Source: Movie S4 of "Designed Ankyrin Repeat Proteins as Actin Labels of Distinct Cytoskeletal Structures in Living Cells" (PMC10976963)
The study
The authors selected small synthetic proteins (DARPins) that bind actin, tagged them with fluorescent proteins or dyes, introduced them into living cultured cells, and compared where different ones go and how fast they exchange on actin.

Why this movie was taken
It is a close-up of live human osteosarcoma (U2OS) cells expressing one of these probes, DARPin 1784_A7, fused to the green fluorescent protein mEGFP. No drug treatment is mentioned for this movie. There is one panel and one channel, in grey; the display appears inverted, so darker should mean more probe and white is the empty background. The signal reports the probe, both bound to actin and free in the cell. The printed clock runs from 0 to 595 s over 120 frames, about 5 s apart. A scale bar is drawn but its length is not given. The microscope is not stated for this movie; the paper's live imaging is mostly confocal.

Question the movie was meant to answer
Where in the cell does this probe collect, at the edge and inside, and how do the labelled structures change over about 10 min?

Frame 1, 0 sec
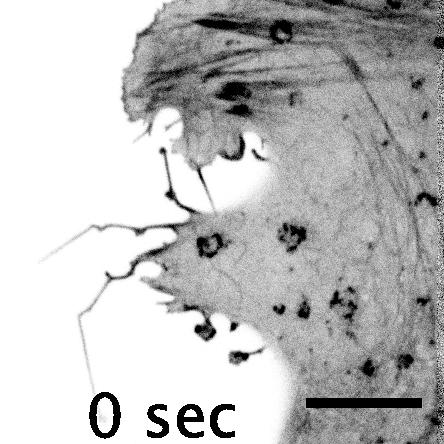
The actin cytoskeleton of a spread U2OS cell is being read through DARPin 1784_A7–mEGFP, which binds actin reversibly. The even grey cytoplasm therefore probably combines free probe with probe on fine or monomeric actin, while darker structures mark denser actin or preferred binding. In migrating cells generally, Arp2/3-branched filaments assemble at the membrane to push lamellipodia, parallel bundles support filopodia, and myosin II pulls on stress fibres anchored at adhesions. The movie asks which of these networks the probe collects on, and how they remodel over ten minutes.

At the start the cell shows several of these states side by side. A broad lobe has a thin, ragged, only modestly enriched rim, with straight bundles, probably stress fibres, running back from it; finer curved bundles cross the cell interior. Between lobes the margin bows inward smoothly, as edges under tension between adhesions often do. Long, kinked, knobbed processes below the lobe look like retraction fibres left by a withdrawing edge, though filopodia are possible. The probe is strongest in curved folds at the bay, probably small ruffles, and in compact patches and rings of puncta inside the cell. These rings are most likely podosomes grouped into rosettes, an arrangement known from some invasive cancer cells (PMC5765046), and the study lists podosomes among the structures labelled in this movie; actin around vesicles or small dorsal ruffles would be the alternatives. Two stalked bodies outside the lower margin hold similar puncta. One frame cannot show which edges are advancing.

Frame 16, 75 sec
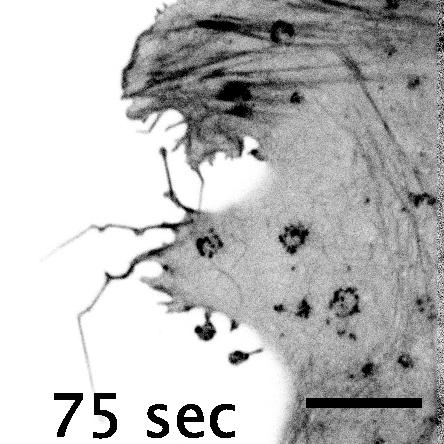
Dense edge actin assembles first at the upper shoulder of the broad lobe and then spreads along its margin toward the tongue. By 10–20 s the shoulder already has a thick probe-rich rim, while the lower half of the front, still pale, frays into spikes and narrow slits at the ends of the straight bundles until about 45 s. The rim then reaches the middle of the front: by 60–75 s it is smooth and dense there and has edged outward over the slits, while the lower corner is still unlabelled. New Arp2/3-driven assembly passed along the edge would explain this, although a ruffle folding upward could also concentrate the probe. The rim's weak enrichment at the start therefore reflected its state at that moment, not an inability of the probe to label dense edge actin.

In the bay, the tongue loses its thick marginal folds, withdraws a little and gains internal arcs, consistent with edge actin collapsing rearward. Its thin tether bends as its ends shift. The long processes barely move, favouring anchored retraction fibres over active filopodia. The main stress fibres also persist, while the interior clusters stay put but rearrange; one scattered cluster closes into a ring, suggesting local actin turnover around a fixed site.

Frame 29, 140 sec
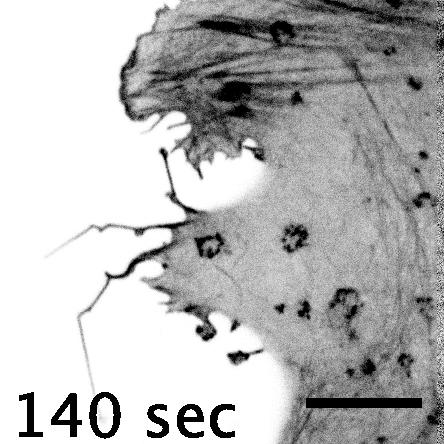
The lobe's band of edge actin keeps travelling along its margin toward the tongue, more than the margin moves forward. The lower front becomes dense by about 95–120 s; at the lower corner, the notch between two spikes fills in, and by 140 s a continuous probe-rich rim wraps around both. Cytoplasm now occupies ground that was bare, which favours true lamellipodial growth, probably by branched assembly between existing bundles, though the thickest parts of the rim could still be ruffling.

The bay tongue instead loses a connection. Its tether to the opposite margin bows, then lets go at about 120–125 s: its far end swings free before the strand shortens to a stub on the tongue. Bowing before release suggests the tether was slack, so an end probably detached and was drawn in rather than snapping under high tension. The tongue becomes more spiky and ribbed. The outer lengths of the long processes hardly change, as expected of anchored fibres, but the root of the lower one becomes more heavily labelled and less wavy, as if actin were bundling or tightening there.

Interior clusters keep their positions but reshape: the one near the process bases becomes an angular ring with a clearer centre, while the largest ring opens into an arc. This fits local assembly and disassembly, as podosome rosettes would show, without proving their identity.

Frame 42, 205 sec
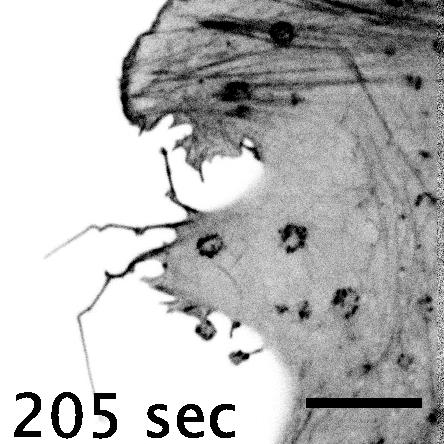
The bay tongue runs through a complete, short-lived actin burst. Between about 150 and 170 s its spiky margin fills in: membrane spans the gaps between ribs and a probe-rich rim forms, curving between two pointed ends. By 185 s that rim thins, and by 205 s the tongue is pale and notched again. Branched assembly webbing between bundles, then disassembly or retraction, would explain this, though brief folding could contribute to the dark rim. The spikes persist at similar places, so they probably mark adhesions or stable bundles.

The broad lobe behaves differently. Its front gains little ground, but from about 195 s its rim becomes thicker and smoother, while its lower corner extends over the thin fibres bordering the notch. Dense edge actin therefore need not mean fast advance; ruffling or rearward flow could offset assembly.

Inside, the central cluster opens into a clearer ring, and the largest arc loses its tail and tightens into a ring of puncta. Several smaller patches fade, so turnover appears to be local rather than cell-wide.

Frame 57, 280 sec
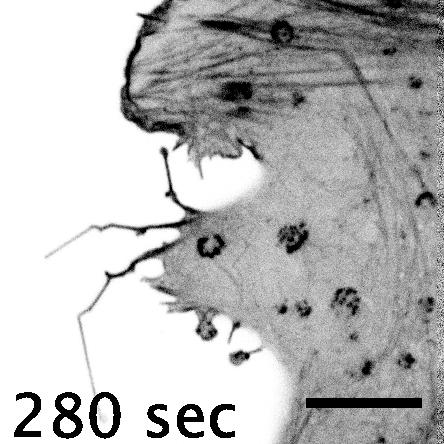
The lobe's actin edge turns over in a sequence that now runs both ways, and its lower corner closes the notch beside the tongue. By 220 s the front rim thins and roughens as probe-rich actin gathers at the corner. A dense spike then projects there and slides back along the margin, away from the tongue and up the front, tilting toward the edge as it goes. The corner stays labelled behind it, and by 270 s, when the spike is no longer separate, a smooth dense rim has re-formed on the front. In spreading fibroblasts, actin bundles drift sideways in the lamellipodium's flowing network and can re-embed in it (PMC7296148), so a bundle was probably absorbed here, though a moving fold seen edge-on could look similar. At 280 s the densest line lies inside a paler edge at the corner, favouring ruffling or fresh extension beyond older actin.

The upper shoulder starts its own protrusion from about 235 s: a broad probe-rich band forms there, a short spike grows out from it by 260 s, and the margin moves outward. The corner meanwhile spreads until it meets the tongue's base; membrane fusion is not shown. A short rim reappears on part of the tongue, suggesting repeated local bursts.

Inside, the central ring fills with puncta while the ring near the processes opens, so neighbouring clusters remodel out of phase.

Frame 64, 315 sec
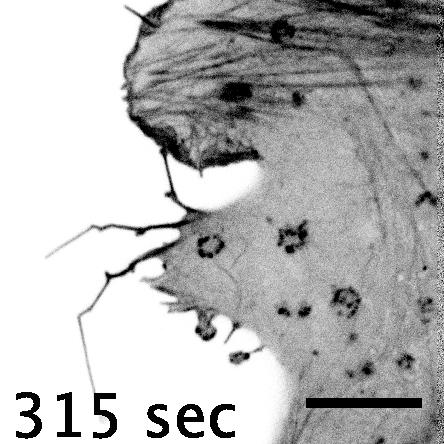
The zone of edge actin assembly moves on from the lobe's front, around its lower corner and onto the tongue, where it drives a second, stronger burst. Between 285 and 300 s the corner thickens and fills the notch beside the tongue. By 305 s a rim is also forming toward the tongue's inner end, and by 315 s a thick probe-rich band spans its margin. The advancing edge partly engulfs a persistent spike and reaches the tip of the nearby fixed process, so this is real spreading, probably branched assembly between existing bundles, with some folding possible.

Meanwhile the front's rim thins, roughens and slips back slightly, while a spike above it lengthens. Such handover resembles the lateral actin waves known in other cells, although separate local activation of the tongue is also possible.

Inside, the central cluster clears again into a ring of puncta, and the ring near the processes closes into a beaded circle, both without moving.

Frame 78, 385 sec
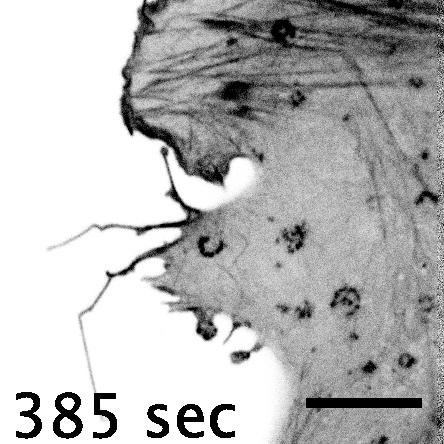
The tongue's second actin burst peaks and subsides while dense edge actin builds again at the lobe's front. Until about 350–360 s the tongue's middle pushes out behind a thick probe-rich band, but its inner margin stays put, leaving a smooth concave edge between them. By 385 s the band thins, probably as branched filaments disassemble faster than new ones form. The outer flank draws back, leaving the tip of the fixed process standing free.

The front re-forms a thick rim from about 340 s, overlapping the tongue's peak. This could be competition for shared actin or regulators, or simply independent cycles. Higher up, the margin fills out and absorbs the long spike by 385 s.

The tongue's spike drifts toward its inner end as the edge advances, so, contrary to my earlier reading, this one is not fixed by an adhesion throughout.

Inside, the ring near the processes opens into a C, the central ring breaks into scattered puncta and the paired patches loosen, all in place, so their turnover remains local.

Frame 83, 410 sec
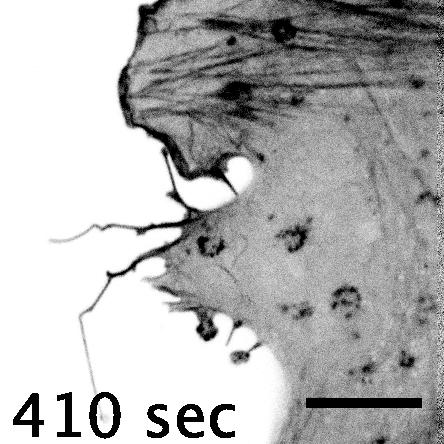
The tongue sends out a narrow actin bundle that bridges the bay again, close to where the earlier tether was lost. Its short inner spike lengthens quickly and reaches the opposite margin by about 395 s. From 400 to 410 s its tip mainly shifts inward along that margin as the spike tilts. The tip advances more than the tongue withdraws, favouring filopodium-like growth over a retraction fibre left behind. Contact is visible, but attachment is not.

Around it, the tongue's blunt end draws back into a smooth concave edge, as edges under tension often do. The lobe's corner absorbs its small spike by 395 s and spreads to the tip of the fixed process. A continuous probe-rich rim then runs from the front down the tongue's outer flank, suggesting renewed branched assembly there.

The upper long process lets go at its far end: its outer segment, straight and fixed until about 380 s, swings aside from 385 s and is curved by 405–410 s. The rest stays in place. This is what an adhered retraction fibre would do on losing its outermost anchor.

Inside, the C-shaped ring becomes lumpy and a compact patch scatters into puncta, all in place. The oblique fibres fade as well, but patches and fibres across the interior lose contrast together, so a focus change is as likely as disassembly.

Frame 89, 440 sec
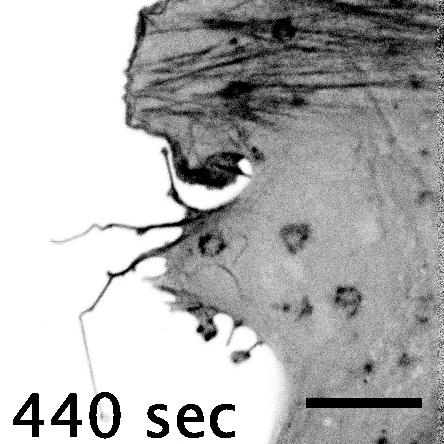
The tongue enters a third actin burst, now directed into the inner bay that its second burst left open. Probe first thickens at the base of the bridging bundle by 415–420 s, then spreads along the blunt end. By 440 s a broad, dense band has advanced on both sides of the bundle, leaving only a small gap at the inner end. The bundle stays visible within the band, so branched assembly probably webs outward around it, although a folded ruffle could add to the density. Its tip keeps sliding inward along the opposite margin, which argues against firm attachment at one spot. That margin, where it runs into the process bases, has become darker too, probably a tightening actin bundle.

The lobe's front does the reverse: from about 425 s its rim thins, roughens and slips back slightly, and the corner draws away from the fixed process. This repeat of the front-to-tongue sequence strengthens the case for handover or a lateral wave, without revealing the signal.

Inside, three neighbouring clusters become more ring-like in place, so their puncta are still being rearranged. Their paler look is shared by every patch and fibre away from the lobe, and pale ovals, probably vesicles, come into view, so the focal plane has probably shifted and fading alone is not evidence of disassembly.

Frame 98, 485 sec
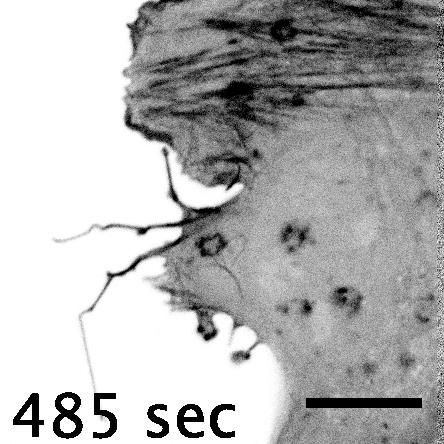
The tongue's third actin burst finishes closing the inner bay, then its dense network breaks down while the ground gained there is largely kept. The last gap shrinks by 450 s and is filled by about 460 s, bringing the tongue against the opposite margin, though overlap and fusion cannot be told apart. From 455 s the band breaks into arcs and fades, probably as branched filaments disassemble. Its outer flank loses its rim and draws away from the fixed process. The bridging bundle shortens and curves inside the tongue, while a second spike, first visible beside it at about 445–455 s, grows and tilts by 485 s, so bundles outlast the surrounding band.

As the tongue fades, the lobe's lower corner builds a thick rim from 470 s, but the front above becomes pale and spiky, and a narrow cleft begins to cut into it. This renewal starts at the corner, which weakens a fixed front-to-tongue sequence.

Inside, the ring near the processes sharpens and the central cluster becomes beaded, both in place. The lower patches look paler, which the probable focus shift could explain.

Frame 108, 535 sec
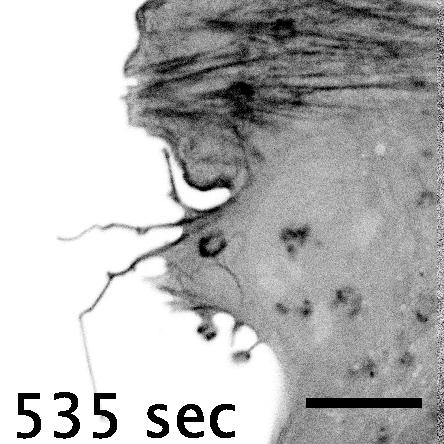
The corner's actin burst peaks, collapses and is followed by a fourth burst on the tongue. The corner's probe-rich rim thickens and spreads to the tip of the fixed process by 495–500 s. It then shifts toward the tongue and thins from 510 s, leaving the corner pale and slightly withdrawn by 520–525 s. A smooth, dense rim then forms along the tongue's outer flank and blunt end by 535 s, probably through renewed branched assembly. This again fits lateral handover, now starting at the corner, though the pale interval also allows independent activation. The tongue gains little ground overall, but the bay's inner end shortens.

The tongue's two spikes merge into its edge by about 495–500 s, so the bundles outlasted the earlier band only briefly. A thin curved line now runs from the bay's inner end up into the lobe's bundles, close to where the tongue met the cell body; it is probably an actin bundle along that contact, or the edge of an overlap. The upper front replaces its ragged margin with a smooth, dense rim at about 500–515 s, which thins by 535 s, while the cleft persists below it.

Inside, the ring near the processes becomes rounder and uneven and the central cluster turns lumpy, both in place. The large lower cluster pales, by turnover or because it lies out of focus.

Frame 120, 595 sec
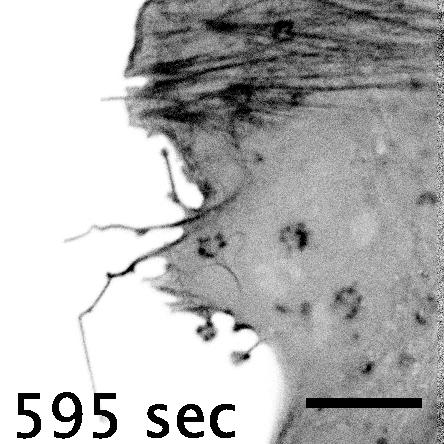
The tongue's fourth actin burst sweeps outward, then collapses, leaving its ground largely intact. By 545–555 s the probe-rich band extends from the blunt end up the outer flank toward the lobe's corner, opposite to the earlier spread, so any lateral wave has no fixed direction. The band thins from 565 s and is ragged by 595 s, probably as branched filaments disassemble, with one dense spot left at the inner end. The bay keeps closing from within despite this fading, and a thin bundle still traces the contact between tongue and cell body.

The lower margin has its own event. A thin fibre beside the stalked bodies loosens at about 540 s, bends and recoils within 10 s, and a dense actin patch appears where it joined the cell. By 595 s this patch has spread along the neighbouring margin, while a smaller one appears nearby. A retraction fibre that lost its anchor, followed by new assembly at its base, would explain this, though compacted actin from the recoiled fibre may contribute.

The upper front flattens into a smooth, thinly rimmed edge. Below the persistent cleft, a fine spike lengthens until about 575 s, probably a filopodium built by parallel filaments.

Inside, the ring near the processes breaks into puncta, the central cluster opens into a lopsided ring and the large lower cluster becomes a beaded circle, all in place. Over ten minutes the probe has followed minute-scale edge bursts, local turnover in probable podosome clusters and longer-lived bundles.

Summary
The U2OS cell remodels several actin networks at different speeds, all reported by DARPin 1784_A7–mEGFP. At the edge, dense actin forms and disperses within minutes, probably through Arp2/3-branched assembly followed by disassembly, with some ruffling. On the broad lobe it began at the upper shoulder by 10 s and spread along the front to the lower corner by 140 s. The neighbouring tongue had four bursts, around 150–170, 315–360, 415–460 and 535–555 s. The first burst's ground was lost again, whereas the later ones largely kept theirs, so the tongue met the opposite margin around 460 s and the open space around it shrank by about three quarters by 595 s. The lobe's upper shoulder also advanced from about 240 s. Thin bundles bridged the bay: one let go near 120–125 s, and another grew across by about 395 s before being absorbed into the spreading edge. Inside, clusters of puncta switched between rings, arcs and scattered dots while staying in place. Long external processes mostly persisted, as anchored retraction fibres would, but one lost its outermost anchor at about 385 s and a short fibre on the lower margin recoiled at about 545 s. Probable stress fibres lasted longer than the edge bursts, although individual bundles changed.

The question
The probe collects in transient rims, spikes, long processes, straight bundles and internal clusters, above an even cytoplasmic background. Edge enrichment depends on the edge's activity: compare the weak lobe rim at 0 s with the dense one at 205 s, and the tongue at 205, 385, 440 and 595 s. Internal clusters change shape without moving, while bundles persist longer. The clusters are most likely podosome rosettes: they are rings of puncta, they hold position for ten minutes as travelling dorsal ruffles would not, and the study lists podosomes for this movie. In Src-transformed fibroblasts, rosettes last from about one to several hours (PMC5765046), so the movie may show only part of their life. The movie answers clearly where this probe collects and how those structures change in this cell. It answers only partly which actin networks they are: without a second actin marker or an mEGFP control, probe preference, actin density and membrane folding cannot be separated, nor can probe exchange be measured. After about 400 s interior patches and curved fibres pale together as vesicle-like ovals appear, so a focus shift probably explains much of that fading.

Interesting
1. Edge bursts travel and recur: shoulder to corner at 10–140 s, then the tongue; corner back up the front at 210–270 s; front to tongue around 280–315 and 410–440 s; corner to tongue at 470–535 s; then tongue back toward corner at 545–555 s. This could be an excitable actin wave, as protrusions travelling along the cell edge are known in other cells (PMC3914813), or independent local cycles. Recurrence and local spread are clear; coupling between lobe and tongue is uncertain. Edge kymographs with Arp2/3 and Rac reporters, plus acute Arp2/3 inhibition, would test it.

2. Stalked bodies outside the lower margin contain puncta and rings resembling the internal clusters, and also rearrange (0, 440, 595 s). They may hold podosome-like or vesicle-associated actin able to turn over in nearly isolated cytoplasm. Resemblance is clear, shared identity is a guess. Cortactin, vinculin and endosome markers, with FRAP of the stalked bodies, would help.

3. When the fibre on the lower margin recoils at about 545 s, dense actin appears at its base and spreads along the edge by 595 s. Loss of an anchor may have triggered local assembly, or the fibre's own actin may have been compacted there. The timing is clear in this one event, the cause is a guess. Cutting single retraction fibres with a laser while imaging Arp2/3 and membrane would test it.

